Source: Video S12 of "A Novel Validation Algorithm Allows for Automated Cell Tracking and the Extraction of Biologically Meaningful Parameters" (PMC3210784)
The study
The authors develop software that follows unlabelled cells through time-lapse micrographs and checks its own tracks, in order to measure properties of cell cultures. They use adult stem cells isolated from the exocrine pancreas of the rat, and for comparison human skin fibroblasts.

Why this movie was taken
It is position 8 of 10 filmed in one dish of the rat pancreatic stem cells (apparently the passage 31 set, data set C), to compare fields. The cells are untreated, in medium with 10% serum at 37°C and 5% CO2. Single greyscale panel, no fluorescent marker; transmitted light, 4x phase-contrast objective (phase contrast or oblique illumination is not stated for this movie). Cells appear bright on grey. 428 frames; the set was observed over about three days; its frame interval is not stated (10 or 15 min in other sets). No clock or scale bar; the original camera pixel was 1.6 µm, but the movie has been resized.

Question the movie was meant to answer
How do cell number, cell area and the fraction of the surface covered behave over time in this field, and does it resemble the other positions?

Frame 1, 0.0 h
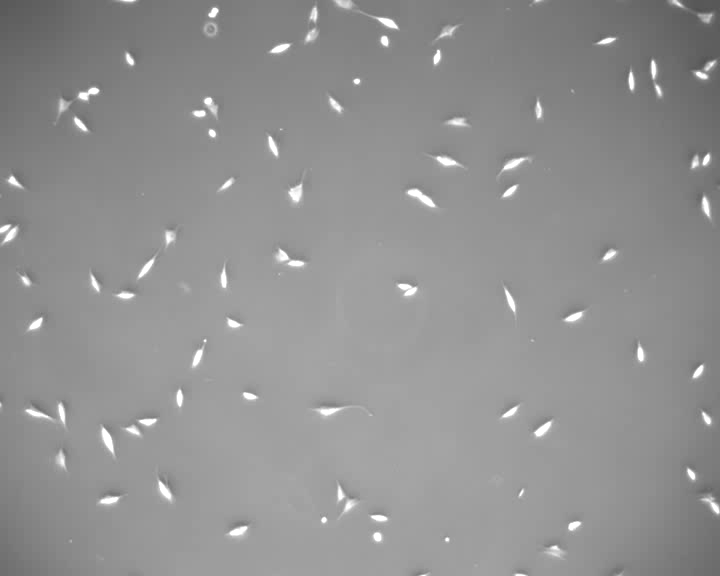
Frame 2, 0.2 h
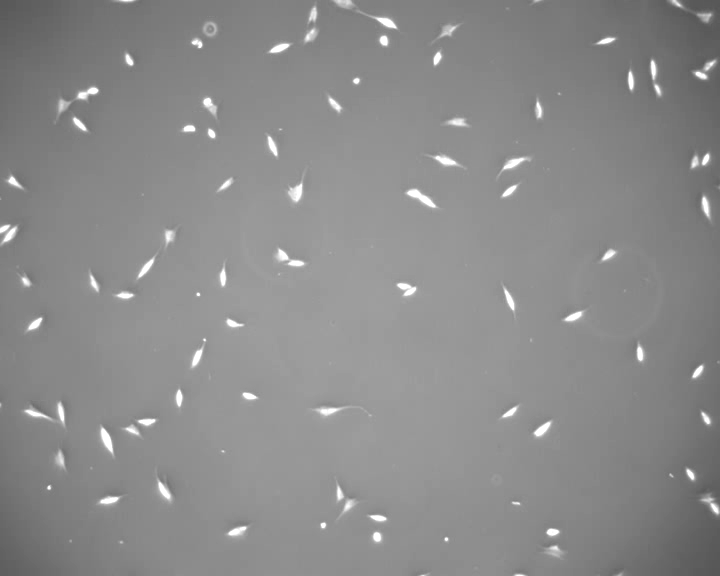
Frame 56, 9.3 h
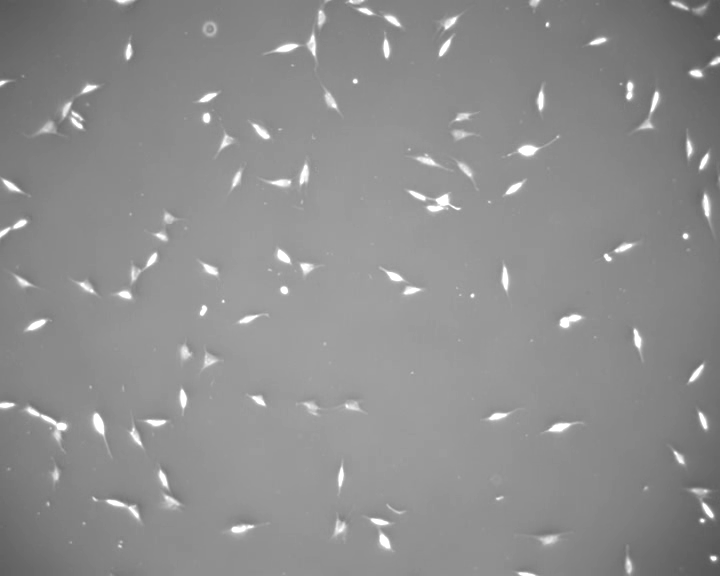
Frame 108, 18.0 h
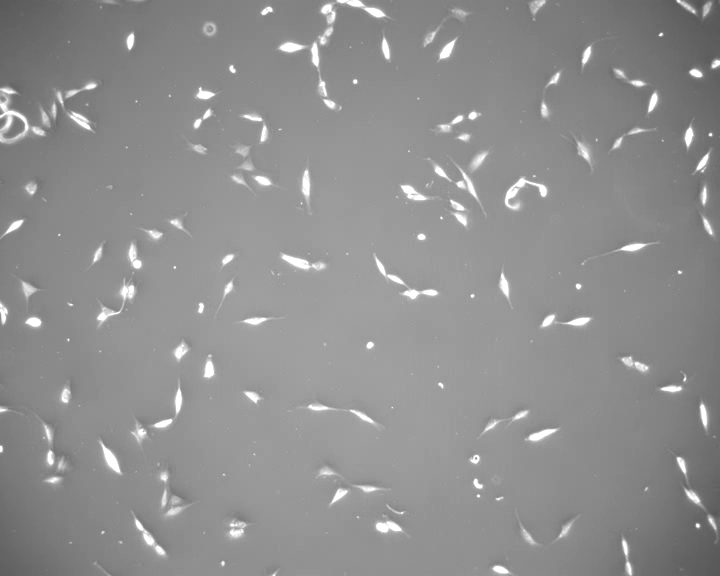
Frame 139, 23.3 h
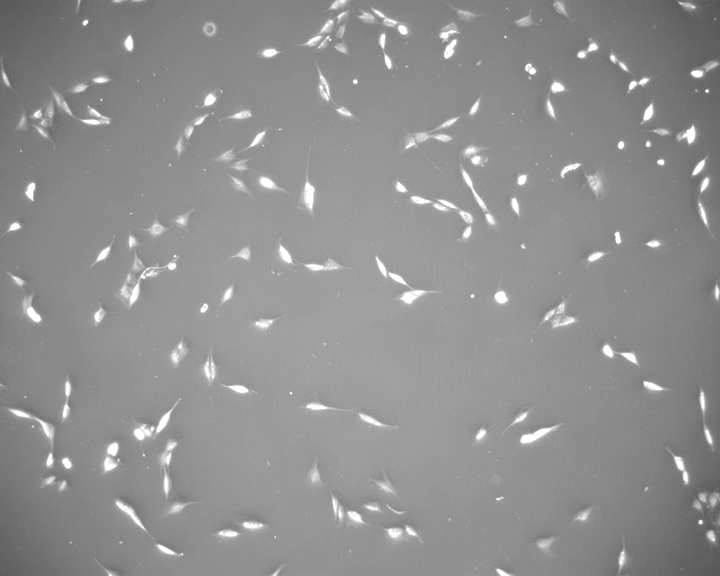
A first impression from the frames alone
Isolated founder cells wait more than 20 h for their first division, and a daughter then cycles in about 13 h. Seen: the long-tailed spindle and the lone spindle to its left are both present in the first frame. Neither visibly divides until about 21–22.6 h, although neighbours born near 9 h divide again after 10–12 h. The outward-moving daughter of the long-tailed cell then stays a single spindle until about 33 h and is divided by 34.9 h, so its cycle is only about 13 h. The notes also record slow population growth until 28 h and faster growth afterwards. Inference: this could be a cooperative (Allee-like) effect in which low local density slows cycling until secreted factors or deposited matrix accumulate. It could also be a cell-specific lag after plating. The notes quote the average doubling time but do not examine this shift within one lineage against local density.

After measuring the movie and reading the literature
Slow first division is mainly a culture-wide lag
Two lone rat pancreatic stem cells did wait about 22–23 hours before first dividing, but long waits were seen in 18 of 72 followed starting cells, lone and crowded alike, and a cell's apparent size at the start predicted the wait far better than its distance from neighbours.

Tests that could not be run come first: no plating series, medium exchange or cell-cycle marker exists here, so cause is untested. Local density itself could be tested, and no clear effect was found.

The reader saw two isolated spindles take more than 20 h to divide, then a daughter cycle quickly, and suggested that lone cells are held back. Both sightings stand: the long-tailed cell divides at about 22 h and the spindle to its left at 23-24 h, each single before then. The outward daughter's cycle is about 12 h and its sister's about 10 h, but the left spindle's daughters take about 15.5-17 h. Nor are these two typical: the equally open spindle between them divides at 7-9.5 h, and founder 61, with no neighbour within 80 px, at 4.4 h.

I scored 41 founders here and 31 in position 3. Of 72, 18 waited over 20 h: 6/18 of the loosest quarter and 12/54 of the rest (p=0.36). Nearest-neighbour distance did not predict the wait (pooled rho 0.07, interval -0.18 to 0.31). Against my reading, all density measures lean the reader's way, the third-neighbour trend reaches 0.34 (p=0.03) in this movie, and one pooled subset gives p=0.054; position 3 shows no such trend. Founders dropped as unclear were more crowded, which weakens the test. A strong effect of isolation is excluded; a weak one is not.

The strong predictor was bright area in the first frame (rho -0.59, -0.73 to -0.40), in both fields and after removing large objects, edge cells and early dividers. That small cells were early in their cycle is inference.

A real lag exists in the whole culture. Steady 12.5 h cycles would leave almost no founder waiting 20 h. All six fields examined grew more slowly in the first 12 h than at 36-48 h, and Fig S1A shows the slow start at all ten positions. Recovery after plating is the likeliest reason; dish-wide conditioning remains possible.

The source paper thus plots the slow start of this experiment, names an initial lag phase in data set A, and gives about 12 h as the ordinary subconfluent life time. Fig 13C shows no shift of the main band at low density, though long outliers are commoner there. It does not report founder waits or neighbour distances. The nearest paper opened, on human embryonic stem cells, already ties first division after plating to cycle stage and recovery.

So this is an ordinary lag plus asynchrony, read from two hand-picked cells. Limits: eye scoring every 1.35 h, partly unblinded, one dish.

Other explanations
1. LOCAL-DENSITY (ALLEE-LIKE) DELAY. For: the pooled leanings, the 3rd-neighbour trend in the main movie and the borderline 100 px count listed above; loosest quarter 6/18 vs 12/54 >20 h. Against: no pooled density test reaches p<0.05; the trend is absent in position 3; of the two scored founders with no neighbour within 80 px, one divided at 4.4 h and the other at 17.2 h; founder 11, with a neighbour 19 px away, waited about 22 h; across six fields, starting count is not positively related to early growth (rho -0.49 to 12 h, p=0.32; -0.17 to 24 h, p=0.74; only six fields). Tiles with fewer starting cells grew more (rho -0.32), but regression to the mean biases this. As main cause about 5%; as a weak contributor about 20%.
2. DISH-WIDE CONDITIONING of the medium with time. For: all fields speed up together. Against: nothing excludes it; it would not make local isolation matter. About 15% as main cause.
3. SLOW OR QUIESCENT SUBPOPULATION. For: two founders (52, 55) waited 28-29 h; daughters of early dividers 35 and 61 took about 20 and 24 h. Against: late founders 42 and 48 had daughters cycling in 10-17 h. About 5% as main cause, 10% as contributor.
4. MISSED EARLIER DIVISION of the two named cells. Against: single throughout checks. About 2%.

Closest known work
Nearest: PMC4110749 (opened at the relevant passages), human embryonic stem cells filmed after plating. Same: time to first division after plating on single cells, tied to cycle stage and recovery from reseeding, compared between isolated and touching cells. Differs: touching cells divided more often, but the isolated cells that divided did so sooner (median 8 vs about 17 h); heavy cell death. Left as new: only that in these rat cells the wait follows frame-1 bright area and not clearly neighbour distance (72 founders, two fields), an expected kind of result.
PMC6695196 (opened): BT-474 cells at very low number show a weak Allee effect. Same as the reader's hypothesis; differs in using controlled seeding and well counts.
PMC6095894 (opened): larger volume at birth goes with shorter G1. Same direction as the area effect; here only projected bright area at unknown phase.
PMC3210784 (source, opened): slow start and about 12 h cycles.
PMC8923455: abstract only, model of autocrine Allee effects.

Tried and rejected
Automatic tracks only centred the crops; some swapped to debris or neighbours (for example founders 8, 21/25, 47, 49), so divisions were scored by eye and unclear founders dropped (41 of 65 kept in the main movie; 31 of 48 shown in position 3). Dropped founders in the main movie were more crowded, which weakens the density test. Scoring was not blind in the main movie; densities and areas had not been printed for position 3. Several density measures were tested; the one p=0.03 is uncorrected. Interior-only main movie: nearest neighbour 0.03, 3rd neighbour 0.32, p=0.12, n=25. One position-3 founder undivided at the end was set to frame 200. The tile-growth test is not used as evidence because of regression to the mean, migration and merging. An earlier reading that the sparsest field 'grew fastest' is softened: position 10 gained 0.53 doublings to 12 h against 0.35-0.45, but the six-field correlation is not significant. Searches for post-trypsin single-cell lag found no closer paper.

